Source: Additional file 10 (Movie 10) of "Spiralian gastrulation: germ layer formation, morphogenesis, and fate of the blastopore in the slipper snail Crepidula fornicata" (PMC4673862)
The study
The authors inject lineage tracers into single identified cells of living Crepidula fornicata embryos and use live imaging to follow where the descendants go during gastrulation, and which tissues they form around the blastopore (the opening into the developing gut) and the gut.

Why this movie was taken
It is a live close-up of one labelled clone, accompanying a still image in the figure on cells of the posterior blastopore lip. The 3c2 cells, one daughter lineage of the third-quartet micromere 3c, carry the injected dye diI (red), which marks cell membranes; unlabelled neighbours are dark. No genetic or drug treatment is mentioned. It is a single-panel confocal time-lapse of 16 frames. The related still belongs to a set from embryos late in gastrulation. Frame interval, duration, exact age and orientation are not stated for the movie (anterior is probably up), and no clock or scale bar is visible in the frames supplied.

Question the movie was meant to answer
What do the 3c2-derived cells look like at this stage, including their shape, arrangement and surfaces, and what, if anything, moves or changes over time?

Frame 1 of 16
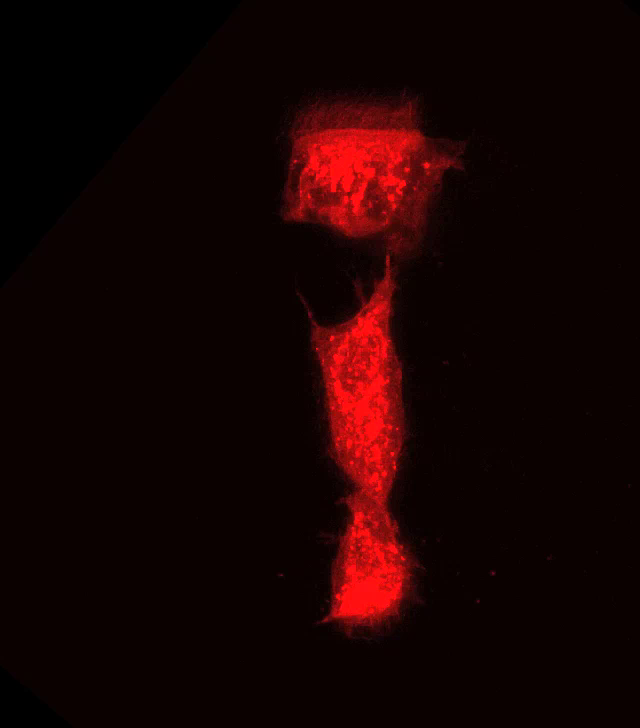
The 3c2 clone is arranged as a narrow file of cells that belongs to the posterior lip of the blastopore, the opening into the future gut. In *Crepidula*, 3c2 and 3d2 descendants intercalate across the midline to zip the blastopore narrower from posterior to anterior, and their progeny along that edge then grow cilia and form the neurotroch, a ventral ciliated strip (PMC5603038). Because diI is inherited only by descendants of the injected cell, the movie can show whether these cells crawl, rearrange, divide or beat cilia.

At this moment the clone comprises at least three labelled bodies: a broad, block-like one at one end, then an elongated one and a tapered one joined at a neck. The neck is probably a contact between two cells: in the study's companion two-colour movie a similar neck forms between two 3c cells that each already have a nucleus. The middle cell sends slender processes toward the block across a dark gap, and the longest nearly reaches the block's faint margin. A 3d-derived cell fills the matching gap in the companion movie, so one probably lies here, unlabelled. Short spikes leave the terminal cell; these could be filopodia or stretched adhesions. The block bears a finely striated fringe beyond its sharp edge, probably neurotroch cilia facing the blastopore. Bright granules fill the cytoplasm, probably internalised dye in endosomes or yolk-associated membrane. One frame cannot show active extension.

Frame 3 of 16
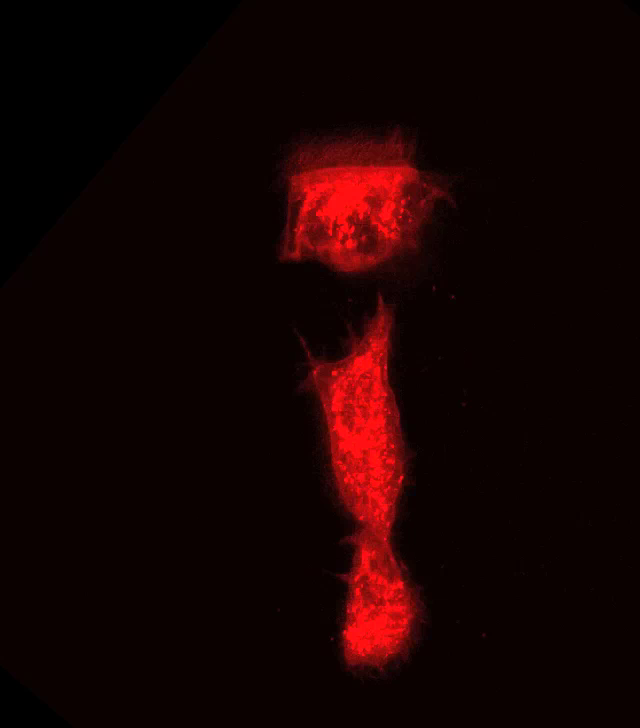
The 3c2 cells keep their arrangement while their margins remodel. The whole file shifts the same distance toward its tapered end, so the cell bodies keep their spacing. Shared displacement of this kind fits the embryo drifting or rolling, or the whole lip moving, better than cells crawling past one another; unlabelled landmarks would be needed to decide.

Local changes stand out against it. The middle cell's longest process pulls back from the block's margin, widening the clear space between them by about a quarter although the bodies have not moved apart. Its shoulder process also shortens a little, while a small new projection appears beside it. The block's lateral process narrows into a hook. The terminal cell loses its pointed corner spur, and its flat end becomes rounder, with short spikes. These are probably actin-driven protrusions being withdrawn and renewed along unlabelled neighbours, although a slight focus change could contribute. The granules in the block also shift, suggesting vesicle traffic. The neck persists without visible separation, so no division is seen. The fringe stays on the same face, which fits cilia, but beating is not resolved.

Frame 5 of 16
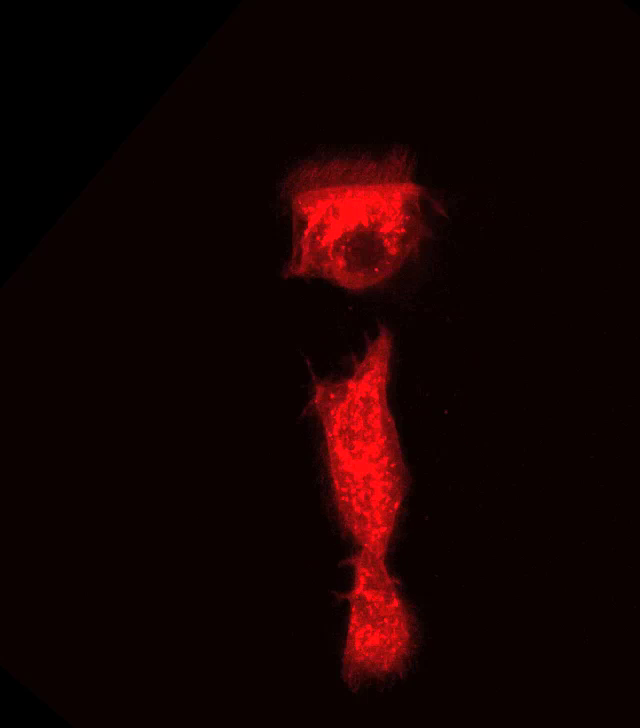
The block-like 3c2 cell now shows its internal polarity. A round, dye-poor area has widened from a small patch in the half facing the rest of the file, with the granules crowded between it and the fringed face. This is probably the nucleus, which diI labels poorly, although a vacuole or yolk body is possible; a small focal shift, or granules clearing from above it, could have exposed it. A basal nucleus below an apical granule pool would make the fringed face apical and strengthen the case for cilia.

The file keeps drifting toward its tapered end, but the terminal cell's outer end hardly advances, so this cell looks about a tenth shorter while its bright granule mass dims. Both would follow if the terminal cell tilts away around the curve of the embryo, so this need not be contraction. Its end carries a brush of short bristles.

The middle cell's longest process shortens and blunts, mostly in the second half of the interval, and its shoulder process shrinks further but persists. This is probably local actin-based retraction rather than the cell withdrawing. The neck narrows slightly and remains intact.

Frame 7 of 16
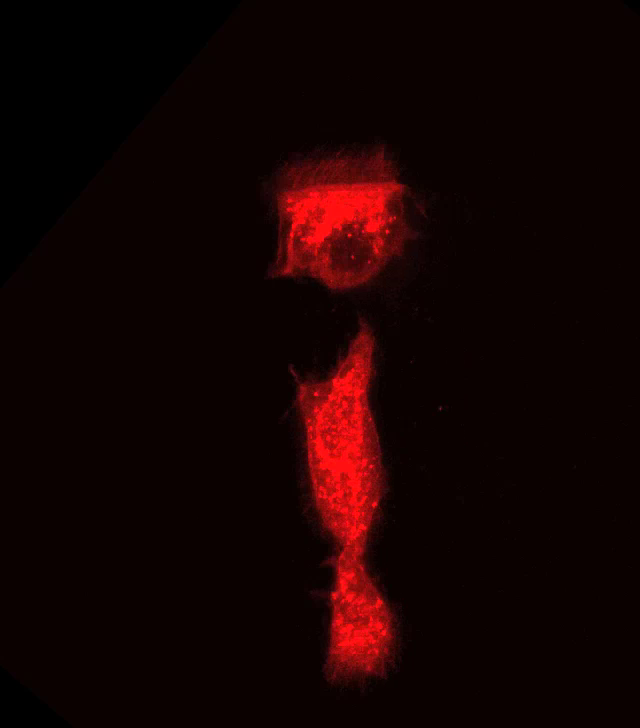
The 3c2 clone keeps its architecture while its finest protrusions turn over. The round, dye-poor area in the block-like cell keeps its size and place through the interval, which favours a nucleus over a passing vacuole. The few bright specks that appear over it are probably vesicles above or below the nucleus. Granules still crowd toward the fringed face, so the proposed apical-basal polarity holds. The fringe stays on that face; small changes in its sharpness come and go with the whole image, so they say nothing about beating.

Around the neck, the terminal cell loses a small side spur late in the interval and its opposite lower process fades, leaving a smoother shoulder. The middle cell's shoulder filopodium shortens into a blunt-tipped hook, while its main tip keeps only a fine spike. This is probably actin-driven probing without net advance. All the bodies shift sideways together, and their drift toward the tapered end stops and begins to reverse, which strengthens embryo movement over directed migration. The neck persists without separating.

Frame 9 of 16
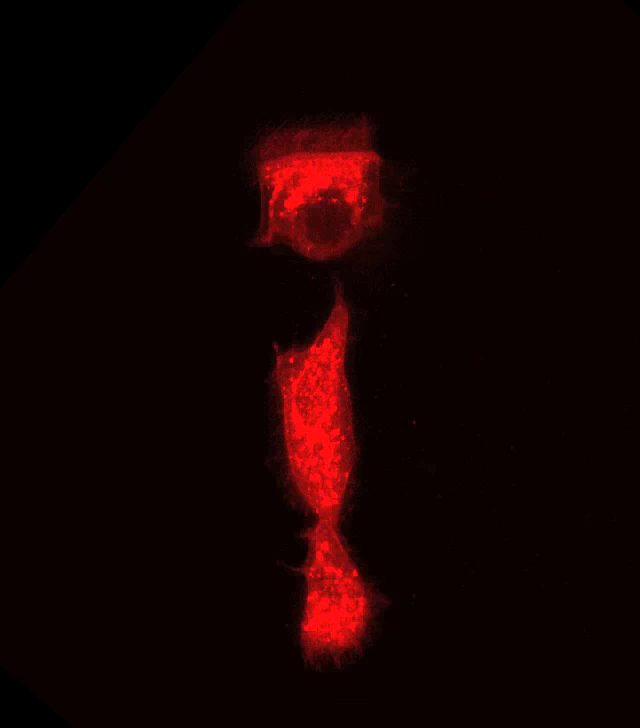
The 3c2 cells keep the same order and contacts while the join between the middle and terminal cells thins. Granules clear from the neck, leaving a smoother, dimmer bridge. The file now moves back toward its fringed end, reversing its earlier drift, and the terminal cell's outer end lags. The terminal cell looks slightly longer and its granule mass brightens again; the same changes ran the other way as the file drifted outward, so embryo tilt explains them better than stretching. The thinning of the neck does not reverse in this way, and so may be a real change of shape. The bridge is unbroken, so neither abscission nor loss of contact is shown.

The terminal cell re-extends a fine, curved filopodium from the same place on one flank and a faint pointed process from the other, while the middle cell's tip draws out into a thin spike. Its shoulder filopodium shrinks to a stub. Protrusions therefore regrow as well as retract.

In the block-like cell, the specks over the dye-poor area have gone, leaving a clean oval about a sixth wider, which strengthens the nuclear reading. A fainter oval outline within the middle cell's granules is probably its nucleus. The fringe persists, but its beat is unresolved.

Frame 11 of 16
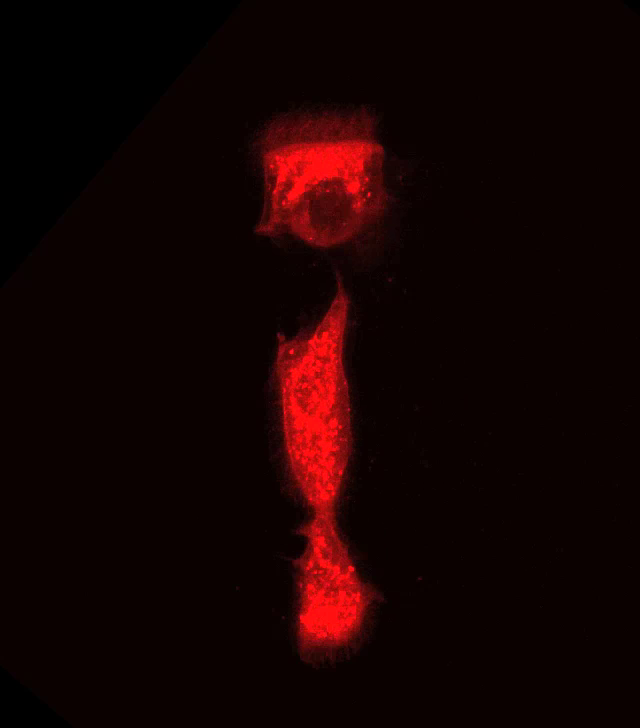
The 3c2 clone holds its order and contacts while the file is again carried toward the fringed end. The block-like and middle cells move in step across both intervals, so the gap between them hardly changes. The terminal cell lags, leaving the file marginally longer, which fits mild stretching or, more simply, embryo tilt. The neck stays continuous.

Protrusions turn over without net advance: the terminal cell's curved filopodium shortens, while a spur nearer the neck becomes more distinct. The middle cell keeps its fine leading spike and shoulder stub, perhaps held by unlabelled neighbours.

In the block-like cell, labelled cytoplasm now covers one side of the dye-poor oval, probably because focus changed slightly across a rounded nucleus. Granules remain apical, supporting its polarity, and the fringe persists with its beat unresolved. The terminal cell's end also bears fine, roughly parallel bristles; I called these spikes filopodia or adhesions, but cilia are also possible.

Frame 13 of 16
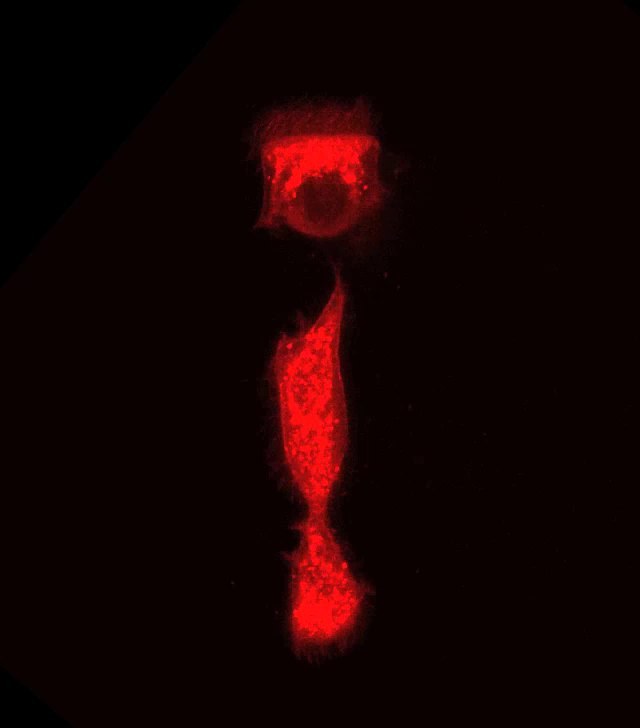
The 3c2 cells are still joined in the same file, and the middle and terminal cells are now linked by a longer, slimmer bridge. The middle and terminal cells lag the fringed end slightly and equally, so the small lengthening of the file lies between the block-like and middle cells, fitting mild stretching or tilt. The bridge stays labelled throughout, so no separation is shown.

The finest surface structures change most. The terminal cell's curved filopodium shortens to a blunt spur and its opposite process draws in, while the middle cell's shoulder breaks into several short spikes, probably by actin turnover. Fine hairs along the middle cell's flank become easier to see, and the terminal bristles splay. Both could be cilia or microvilli, so ciliation may not be confined to the block-like cell.

That cell's fringe keeps slanted striations and an uneven outline, as cilia would, though no beat is resolved. Its dye-poor oval is cleaner and more evenly rimmed, again fitting an interphase nucleus seen at a slightly different focal level.

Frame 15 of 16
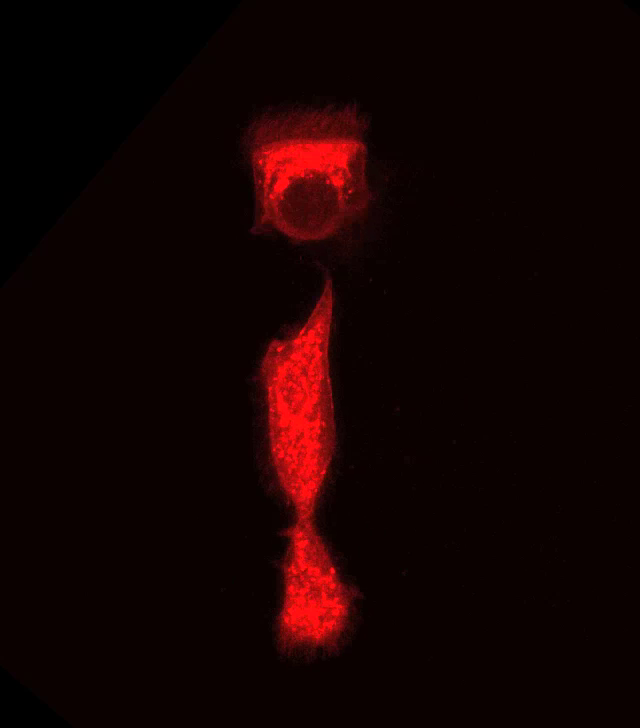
The 3c2 clone keeps its order, and the slight lengthening seen earlier does not continue. The cells shift together, mostly sideways and a little back toward the tapered end, and the length of the file holds, so embryo movement and tilt now look likelier than sustained extension.

The join between the middle and terminal cells shortens into an hourglass and thins a little more. Partway through, fine membrane lines converge there, favouring two tapered cells in contact over a late division bridge, though the join itself is not resolved.

The middle cell draws in its shoulder spikes, leaving a smooth, rounded corner, and the blunt remnant of the terminal cell's curved filopodium fades. The spur at the neck persists, perhaps anchored to an unlabelled neighbour.

The block-like cell's fringe keeps coherently slanted striations, supporting an aligned ciliary array without resolving its beat. The middle cell's dye-poor oval becomes clearer and the block's remains clean, fitting nuclei at a slightly different focal level, with no sign of mitosis.

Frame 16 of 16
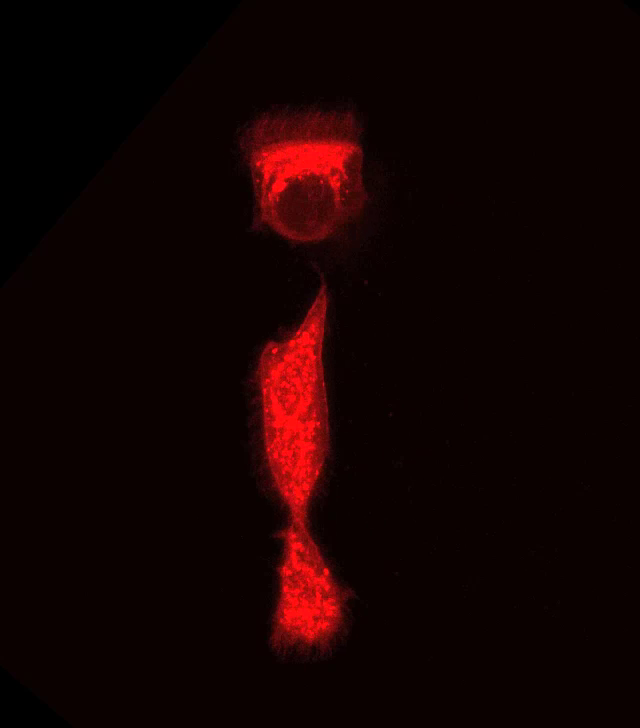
The 3c2 clone ends the movie in the same file, with its surface projections changing more than its cell bodies. On the block-like cell, a tuft at one edge of the fringe becomes less prominent while the rest keeps its slant. Movement of a few cilia could do this, but so could focus, so the frames show an aligned ciliary array without showing a beat or its direction.

Hairs along the middle cell's flank become more distinct, and bristles still cover the terminal cell's end, so these cells are probably ciliated too. Some spikes I attributed to actin turnover may therefore have been cilia changing position or focus.

The bodies shift sideways together, again fitting embryo movement. The middle cell's tapered tip pulls back slightly but keeps its fine process. Membrane lines still converge at the neck, which is continuous but only about half as wide as in the first frame. That fits two cells drawing their contact into a narrow point. With the nuclear ovals intact, the movie shows no division, separation or net cell rearrangement.

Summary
The 3c2 clone forms a file of three visible labelled bodies at the posterior blastopore lip, whose cells intercalate to narrow the opening (PMC5603038). The frame interval is unknown, so only frame numbers can be given. In frame 1 a block-like cell with a fringe on one face lies across a dark gap from a middle cell joined to a terminal cell by a neck. By frame 5 the block-like cell reveals a round, dye-poor area, probably its nucleus, with granules packed toward the fringed, presumably apical, face. This polarity lasts to frame 16. The middle cell withdraws its long processes between frames 1 and 9, keeps a fine tip spike from frame 9, and loses most shoulder spikes between frames 13 and 16. The file drifts toward its tapered end until frame 6, then back until about frame 14, which best fits embryo movement. Its terminal end dims and shortens, then recovers, along with that drift. The neck instead thins almost steadily to about half its first width. No cell visibly divides, separates or swaps places.

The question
The movie answers the question partly. It clearly shows shape and arrangement: a block-like cell, an elongated middle cell and a tapered terminal cell keep one order from frame 1 to 16. Surfaces are fairly clear: the block-like cell bears a dense, striated fringe throughout, and finer hairs mark the terminal end and the middle cell's flank, clearest in frames 9–16. All are probably cilia, since 3c2 and 3d2 progeny become the ciliated neurotroch (PMC5603038). The frames do not show a beat: much of the fringe's blurring and sharpening alternates with the sharpness of the whole image. Fine processes come and go, while the cells show no independent migration. Without unlabelled landmarks, a time scale or a stated orientation, the movie cannot relate these cells to blastopore closure.

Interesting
1. The neck halves, and the block-like cell looks about a fifth narrower in frame 16 than in frame 1; the middle cell narrows less. These trends continue when the drift reverses, so back-and-forth rolling alone does not explain them. They could be convergence toward the midline with the two cells drawing apart, but slow rotation or a focal shift, which would also widen the nuclear oval, could mimic them; confidence is low to moderate. Measuring cell volumes in 3D with all membranes labelled would test it.

2. Ciliation seems to differ within one clone: a dense fringe on the block-like cell, sparser hairs on the others. The cells may be differentiating at different rates or toward different fates, or may simply be seen from different angles. The difference is moderately sure, its cause uncertain. Acetylated tubulin staining and high-speed imaging would test it.

3. The dark gap persists between cells of one clone while the middle cell keeps a tip spike pointing across it. In the study's companion two-colour movie a 3d-derived cell sits in the matching gap, behind the fringed lip cells, so intercalation across the midline has probably split this clone too. Here the gap is clear, its occupant inferred. Labelling 3d in the same embryo, plus a junction marker for the neck, would show who touches whom.

